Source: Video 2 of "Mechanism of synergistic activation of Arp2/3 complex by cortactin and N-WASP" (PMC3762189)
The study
The authors use purified proteins, single-molecule TIRF microscopy, bulk polymerization assays and mathematical modelling to study how two activators of Arp2/3 complex, cortactin and N-WASP, work together in the assembly of branched actin networks.

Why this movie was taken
To watch individual cortactin molecules together with growing actin filaments. It is a cell-free reaction in a PEG-coated chamber to which filaments are tethered through biotinylated myosin. It contains 1 µM actin, 33% labelled with Oregon Green (green), and 2 nM mouse cortactin (residues 1–336) labelled with Alexa 568 (red). The caption lists no Arp2/3 complex or N-WASP. One merged two-colour panel, 80 × 80 pixels, with no printed clock or scale bar. The methods give about 107 nm per camera pixel, so the field is probably about 8.5 µm wide. Exposures were 50 ms, with the two channels taken at a 5:1 ratio; the caption gives 3.7 and 1.6 frames per second for the 488 and 561 channels, which does not fit that ratio, so the frame interval is uncertain.

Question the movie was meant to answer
Do single cortactin molecules associate with actin filaments and, if so, where, for how long, and do they change position?

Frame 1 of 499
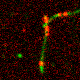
In this cell-free reaction, actin monomers add to filament ends, mainly the fast-growing barbed end, while cortactin binds from solution. Cortactin 1–336 keeps the acidic N-terminus that contacts Arp2/3 complex and the repeats that bind F-actin. In cells cortactin helps build and stabilise branched networks, but no Arp2/3 complex or N-WASP is listed here, so the movie isolates cortactin's own hold on filaments: where it lands, how long it stays and whether it moves.

Cortactin is already bound. At only 2 nM, its signal is concentrated on actin, with one faint spot clearly away from it, as expected if filaments capture it and free molecules diffuse too fast to image. It occupies the filament sides in discrete patches: two on the curved arm, two elongated patches around the junction and one near the lower end, with bare actin between. The lower tip extends beyond its cortactin, so this molecule is not sitting at the very end. The elongated patches probably hold several molecules, too close to resolve.

The junction resembles a branch, but without Arp2/3 complex it is more probably two overlapping filaments or a sharply bent one held by myosin tethers. One frame cannot show growth, polarity, residence time or sliding.

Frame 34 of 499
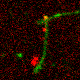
Cortactin is leaving some filament sites while holding others. One of the two molecules on the arm disappears early and the other later; the elongated patch below the junction shrinks to a compact spot, supporting several occupants. Cortactin at the junction persists throughout. Each loss could be dissociation or bleaching, and no lasting bound spot shows convincing sliding along actin.

The filaments themselves are flexing. A short actin end projects past the junction and swings up and down, while the lower end bends from side to side. This favours two overlapping filaments over one sharp bend, with myosin probably tethering them only at some points. The projecting end looks longer than at first, so it may be growing, but its swinging prevents a firm reading.

The lower cortactin stays near the tip until, now, it lies well beside the filament. Because the two channels were recorded at different times, the end probably swung between exposures; true detachment is possible but unproven.

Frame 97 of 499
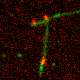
The filament end projecting past the junction is elongating. It lengthens step by step whichever way it swings, from roughly 1 to 1.8 µm on the probable scale, so bending alone no longer explains its change. It is probably a barbed end, where monomers add fastest. The lower end changes little beyond its swinging, so its growth and polarity remain unclear.

Cortactin also captures this new actin: a molecule appears beside the growing end late in the interval and is now at the filament, just behind its tip. That is one landing near an end, not evidence of tip preference or tracking. The compact spot below the junction holds its position, then disappears shortly before the new arrival is seen, through unbinding or bleaching. Cortactin at the junction remains.

The lower cortactin lies back on its filament soon after the displaced view, favouring filament swing over detachment. It stays in roughly the same region afterward, with no convincing sliding.

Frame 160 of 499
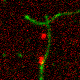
Both free ends are now elongating while cortactin turns over along the filament sides. The end projecting past the junction reaches about 2.5 µm on the probable scale, and the lower end, earlier too uncertain to call, grows out of the field. The lower cortactin keeps roughly its place as that tip moves from about 1.5 to more than 2.3 µm beyond it, so it binds a stable lattice site rather than tracking the barbed end.

Cortactin elsewhere leaves: the molecule behind the projecting tip goes first, then the long-lived one at the junction and a brief newcomer on the arm, by unbinding or bleaching. The junction cortactin's loss leaves a short actin stub visible where it sat, which corrects its position to just past the crossing and supports two overlapping filaments. The stub barely lengthens, so it is probably the vertical filament's pointed end.

A new cortactin lands on the vertical filament in the last few frames. It lies on the actin in some of them and up to about 0.5 µm beside it in others, including now, so it is probably bound to a filament that swings between the two channels' exposures rather than stuck to the surface.

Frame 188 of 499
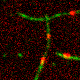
Cortactin is binding stably enough to travel with the actin it holds. The molecule midway along the vertical filament appears alternately on either side of it and now lies on it, yet keeps its distance from the crossing. This supports binding to a swinging filament, with channel lag causing the mismatch. The lower cortactin also keeps its lattice site, and a new molecule lands on the arm late in the interval and stays put.

A third filament swings in with a bright cortactin patch, perhaps several molecules. Its end advances about 1.5 µm in the last few frames and the patch about 1 µm, far too fast for growth, so the loosely tethered filament is probably carrying its cortactin along.

The projecting end, meanwhile, grows steadily to about 3.2 µm. The stub at the crossing stays short, consistent with a pointed end. No cortactin convincingly slides along the lattice.

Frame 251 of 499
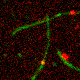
Actin growth now helps separate side-binding from tip tracking. A cortactin molecule lands on the projecting filament, rides its swing at about 2.3 µm from the crossing while the tip gains ground beyond it, then is lost by unbinding or bleaching. That filament reaches about 4.1 µm. The lower end briefly bends back into view about 3 µm beyond its cortactin, showing that it has kept growing.

Residence times vary: the arm molecule persists throughout, the mid-vertical one fades early, and the elongated lower patch shrinks to a compact spot, probably two occupants becoming one.

The third filament's bright patch stays about 1.1 µm from its free end despite swinging. That end is not measurably growing, so it is probably pointed. The patch's final displacement from the actin fits channel lag.

As the projecting filament swings down, the crossing shifts along the vertical filament and returns, temporarily exposing more stub. A fixed branch would not shift this way, strengthening the case for overlap.

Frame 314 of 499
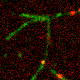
A short filament diffuses in from solution, showing how an apparent branch can form here without Arp2/3 complex. One end appears first near the projecting filament. Then the whole filament, about 2.5 µm long, lies free with cortactin near its middle, and finally it settles alongside the projecting filament close to the crossing. It arrives preformed, so the fork is overlap, perhaps myosin-caught, not nucleation. Its cortactin is no longer distinct.

The third filament's large patch shrinks to a compact spot, supporting several occupants that unbound or bleached. The filament then swings away by about 3 µm in a few frames and carries the remaining cortactin along, still roughly 1.2 µm from its end.

The projecting filament keeps elongating to about 5 µm, with no cortactin marking its tip. Single molecules on the lower filament and arm hold their sites, and another appears farther along the arm. A faint mid-vertical signal is unchanged from before, so it is not a new arrival. Stable side-binding with turnover still fits best; sliding is not seen.

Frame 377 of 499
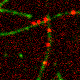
Cortactin is now loading onto the filament sides faster than it leaves. Three spots appear almost together near the crossing, first beside the projecting filament and then on it as it swings, which fits channel lag. They keep spacings of about 0.8 and 0.55 µm to the end, so each holds its own lattice site. This cluster could reflect chance, local cooperativity or actin brought in by another filament; one event cannot decide.

On the vertical filament, one molecule lands below the crossing and, later, another midway. The upper signal vanishes for five frames, then returns about 0.3 µm lower and stays there. Loss followed by a fresh landing explains this better than a slide, though a blink that hid movement cannot be excluded. The lower and arm molecules stay, while a newcomer on the arm just past the crossing is brief.

The short filament lets go and swings across the projecting filament, so its earlier settling was transient contact. It then shifts about 0.8 µm lengthwise, carrying cortactin near its far end until that end leaves view; its near end now hangs free beside the projecting filament. The projecting filament's tip outgrows the field, at over 5.3 µm, far beyond the new cortactin.

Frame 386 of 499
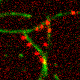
A preformed filament arrives from solution already carrying several cortactin molecules. Its cortactin shows up as a bright patch one view before its actin, as expected from channel lag. About 2.5 µm of actin then appears at once, forking off the projecting filament, and the visible length roughly doubles between the last two views. That is far too fast for polymerization, so the filament is probably settling into the illuminated layer, and the fork is contact, not branching.

Four cortactin spots lie along it, and while it shifts they keep spacings of about 0.9–1.3 µm, so they ride on fixed lattice sites. Their offset from the actin in the last view is probably lag. The filament now lies along the lower vertical filament, where the doubled actin signal suggests side-by-side contact.

The three-spot cluster likewise bends with its filament and keeps its order, while the upper vertical and arm molecules hold position. A second spot beside the lower cortactin is brief.

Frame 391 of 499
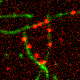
The newly arrived filament is flexing and sliding off its neighbours, carrying its four cortactin molecules along. They shift together, the upper one by up to about 0.7 µm in a single step, yet keep spacings of about 1.0, 1.25 and 0.9 µm, so each stays on a fixed lattice site. The actin picture stays unchanged until now while cortactin keeps moving, because actin was apparently refreshed only once every five frames, which directly confirms channel lag as the cause of their offset.

The refreshed actin shows the fork opening: the newcomer's upper end no longer reaches the projecting filament, and a joint made by Arp2/3 complex would not be expected to part so readily. Below, the newcomer and the vertical filament, previously side by side, now separate and cross. The elongated cortactin patch at the crossing probably holds one molecule from each.

The three-spot cluster swings away from the old actin position and back, then lies on the straightened filament in the same order. The mid-vertical molecule also returns to its filament. No sliding is evident.

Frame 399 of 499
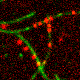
Cortactin is still accumulating on the filament sides around the original crossing. Late in the interval one molecule appears just past the crossing on the arm, and another lands on the vertical filament about 0.5 µm above a resident, while the three-spot cluster, the distant arm molecule and the mid-vertical molecule hold their sites. This is consistent with chance or local cooperativity.

The arriving filament straightens, and its upper end now meets the projecting filament roughly 0.9 µm farther out than before. Contact that opens and re-forms at a different site fits loose overlap, not a branch. Its four cortactin molecules lie on the refreshed actin, then move together off that outdated image as the filament probably swings again, keeping spacings of about 1.0, 1.2 and 0.9 µm.

The elongated patch at the lower crossing separates into one spot on each filament, supporting the earlier two-molecule reading. The short filament that drifted in earlier, its near end still free beside the projecting filament, tilts, and cortactin appearing beneath it moves with it. No sliding is evident.

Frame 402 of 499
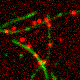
The arriving filament has let go of the projecting filament again, leaving its upper end free about 1 µm away. The contact seen at the start of the interval was therefore reversible, more like loose overlap than an Arp2/3-made branch. Its four cortactin molecules move first, meet the actin when that is refreshed, then begin to leave it as the filament swings on. Their spacings stay near 1.0, 1.2 and 0.9 µm, so they still hold fixed lattice sites.

Near the original crossing, cortactin accumulation pauses. In the last view the recent arrival just past the crossing on the arm and the lower member of the vertical pair both vanish, while the upper member remains. Unbinding or bleaching could explain either loss, so crowding brings no obvious lasting retention. The three-spot cluster rises off the actin image together, probably with its filament.

Two spots also appear beside and on the outer projecting filament; the tilting neighbour may have carried them in, but new landings are possible.

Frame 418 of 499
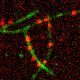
The arriving filament regains contact with the projecting filament, and this time the contact lasts through the rest of the interval. Its free end swings up early, and the meeting point then shifts about 0.9 µm outward and back. That mobility fits filaments touching or loosely held by myosin, not an Arp2/3-anchored branch. Its four cortactin molecules end on the actin or just beside it, still about 1.0, 1.2 and 0.9 µm apart, so the bending does not measurably move them along the lattice.

The three-spot cluster loses its outermost member midway by unbinding or bleaching, while the other two remain bound. The upper and middle vertical molecules and the distant arm molecule also stay, so neighbours turn over independently.

The two spots near the outer projecting filament move together toward its tilting neighbour, about 0.85–0.9 µm apart. This favours the neighbour carrying them over separate new landings, though channel lag obscures which filament holds them.

The arriving filament's lower part straightens, and the separate segment seen beside it passes out of clear view. That segment was already there before this filament arrived, so it is probably another filament rather than a doubled-back tip.

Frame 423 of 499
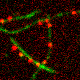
The arriving filament lets go of the projecting filament again and swings like a lever about its crossing with the vertical filament. Its upper end moves about 1.7 µm and is left free, while its lower end tips slightly the other way and the crossing barely shifts. The lower contact therefore acts as a pivot, probably a myosin tether or entanglement, with thermal motion driving the swing. Most of the movement takes only two views, and the freed projecting filament relaxes into a smooth curve.

All four cortactin molecules stay bound through this fast swing. The uppermost travels as far as the free end and the lowest hardly moves, yet their spacings remain about 1.0, 1.2 and 0.9 µm. Actin bending thus neither strips cortactin nor pushes it along the lattice.

The tilting neighbour lifts away from the projecting filament with its two cortactin spots on or close beside it, still about 0.85 µm apart, which settles the earlier doubt over which filament holds them. The remaining cortactin keeps its sites, with no clear turnover.

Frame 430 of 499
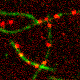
The neighbouring filament swings its free end about 1.2 µm down onto the projecting filament, closing a loop that resembles a branch. The contact lands beside the outer molecule of the old three-spot cluster, which was already there. Cortactin at this junction was therefore not recruited by it, and a fork with cortactin need not be an Arp2/3 complex branch. Only one actin image shows the contact, so its duration is unknown.

The neighbour's two cortactin molecules first rise with it, then drop together by about 0.65 µm, still about 0.9 µm apart. The filament has probably begun swinging back, ahead of its next actin image.

The arriving filament stays free at its upper end but bows. Its four cortactin molecules follow the curve at nearly unchanged spacing, again without sliding.

A new cortactin molecule lands on the arm just past the original crossing and stays, near where an earlier one was lost. Actin there remains available for rebinding.

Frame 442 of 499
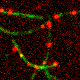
The neighbouring filament loses its loop contact by the next actin image: its free end swings up about 1.2 µm, then comes back close to the projecting filament nearer the original crossing. It finally stands clear by about 1 µm, mainly because the projecting filament sags away. Its two cortactin molecules follow, still about 0.9 µm apart.

A similar false branch forms below. The arriving filament's lower end flicks upward, and another filament, glimpsed at the edge before, swings in to meet it. This junction appears within one actin refresh, too fast for branch growth, then shifts roughly 1 µm inward, favouring mobile overlap.

A cortactin molecule appears only in the last view, near that lower end. It may have landed or come with the newcomer; one view cannot show tip preference.

The arriving filament's four molecules keep their spacing. The two remaining cluster molecules drop with the sagging filament, the inner one merging visually with the upper vertical molecule, so no sliding is implied. The arm and other vertical molecules persist.

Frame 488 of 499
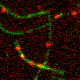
Cortactin is now thinning out around the original crossing while holding elsewhere. The outer cluster molecule goes first, then the neighbouring filament's inner molecule, and by the end the signals at the crossing and the lower vertical site are gone. The lower vertical signal drops out once and returns before that, so blinking or rebinding is possible; bleaching or unbinding could explain the losses. The mid-vertical molecule, both arm molecules and the arriving filament's four persist, the four at unchanged spacing.

Using bound cortactin as lattice marks, the neighbour's free end gains about 0.6 µm and the arriving filament's lower end about 0.4 µm, while its upper end does not lengthen. The growing ends are probably barbed ends, and none carries cortactin now.

The false branch below disappears early, along with the cortactin near that lower end, leaving landing or delivery unresolved. The neighbour instead touches the crossing, then the stub's tip, again mobile contact rather than branching.

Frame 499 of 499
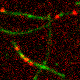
Cortactin exchanges on the arriving filament without any resident moving. The molecule nearest the lower crossing disappears first. After at least two views with only three molecules, a new one appears, fully formed, midway between the second and third, which remain about 1.2 µm apart. A slide from the vacated site would have had to pass the third molecule, so separate unbinding or bleaching, then a fresh landing, fits better.

Meanwhile the filament rocks about the crossing: its upper end swings about 1.4 µm and its lower end tips the opposite way, then both return. Bound cortactin rides along, the uppermost leading the delayed actin image. The mid-vertical molecule is lost early, while both arm molecules and the neighbouring filament's remaining one persist.

The neighbour straightens, and its contact shifts from the stub's tip toward its base, again mobile overlap. Overall, cortactin binds filament sides for varied times, tracks no tips and shows no convincing sliding.

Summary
Actin monomers add to filament ends, while cortactin from solution binds filament sides, holds one lattice site and later disappears by unbinding or bleaching. The frame interval is uncertain, so times are frame numbers. At frame 1 cortactin already sits in patches on two filaments that cross like a branch. By frame 188 the projecting filament has grown from about 1 to 3.2 µm past the crossing, the lower end has left the field, and most early cortactin has gone. By frame 314 a short filament has drifted in from solution and mimicked a branch. By frame 377 the projecting tip has outgrown the field and a three-molecule cluster has formed behind it. At frame 386 a preformed filament arrives carrying four cortactin molecules. From frames 391 to 499 filaments touch, part and pivot, probably driven by thermal motion and restrained by myosin tethers, while bound cortactin rides along. Cortactin then thins around the original crossing by frame 488, but remains on the arm and the arriving filament. The repeatedly moving contacts argue against Arp2/3-made branches.

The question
The movie answers partly. Association and location are clear: discrete cortactin signals bind filament sides, on old and newly grown actin (frames 1, 188, 391), and they do not track growing tips (97–251, 442–488). Residence varies from a few frames to more than 300: the distant arm signal lands at about 176 and is still there at 499. The lower vertical signal lasts even longer, from 1 to 484, although it held probably two molecules until about 222. Seconds cannot be assigned, bleaching can mimic unbinding, and a lasting signal could hide replacement. Position changes mostly reflect filament motion, because spacings stay fixed through large swings (386–430). No convincing sliding appears. The one apparent shift, about 0.3 µm on the vertical filament, follows a five-frame gap (362–366), so replacement fits it better; slides shorter than the optical resolution could be missed.

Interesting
1. Cortactin occupancy is uneven. Three molecules appear almost together near the crossing, and one filament carries four, while long stretches stay bare. This could mean local cooperativity or a favourable lattice state. Confidence is low, since chance could explain it. Test landing positions against random placement over many filaments and cortactin concentrations.

2. Growing ends stay mostly free of cortactin. New actin may offer little binding time, or cortactin may prefer aged, ADP-rich actin. Confidence is moderate for the absence of tip tracking and low for any age preference. Compare landing rates per micrometre on ADP-Pi (BeFx-stabilised) and ADP filaments.

3. Residence differs greatly between sites: the lower vertical and distant arm signals outlast many neighbours, and on the arm and the vertical filament new molecules bind near vacated sites. Binding through different numbers of repeats, filament defects, nearby myosin or small aggregates could explain this. Confidence is high for the spread and low for its cause. Vary laser exposure, count bleaching steps, and compare repeat mutants and myosin-free tethering.

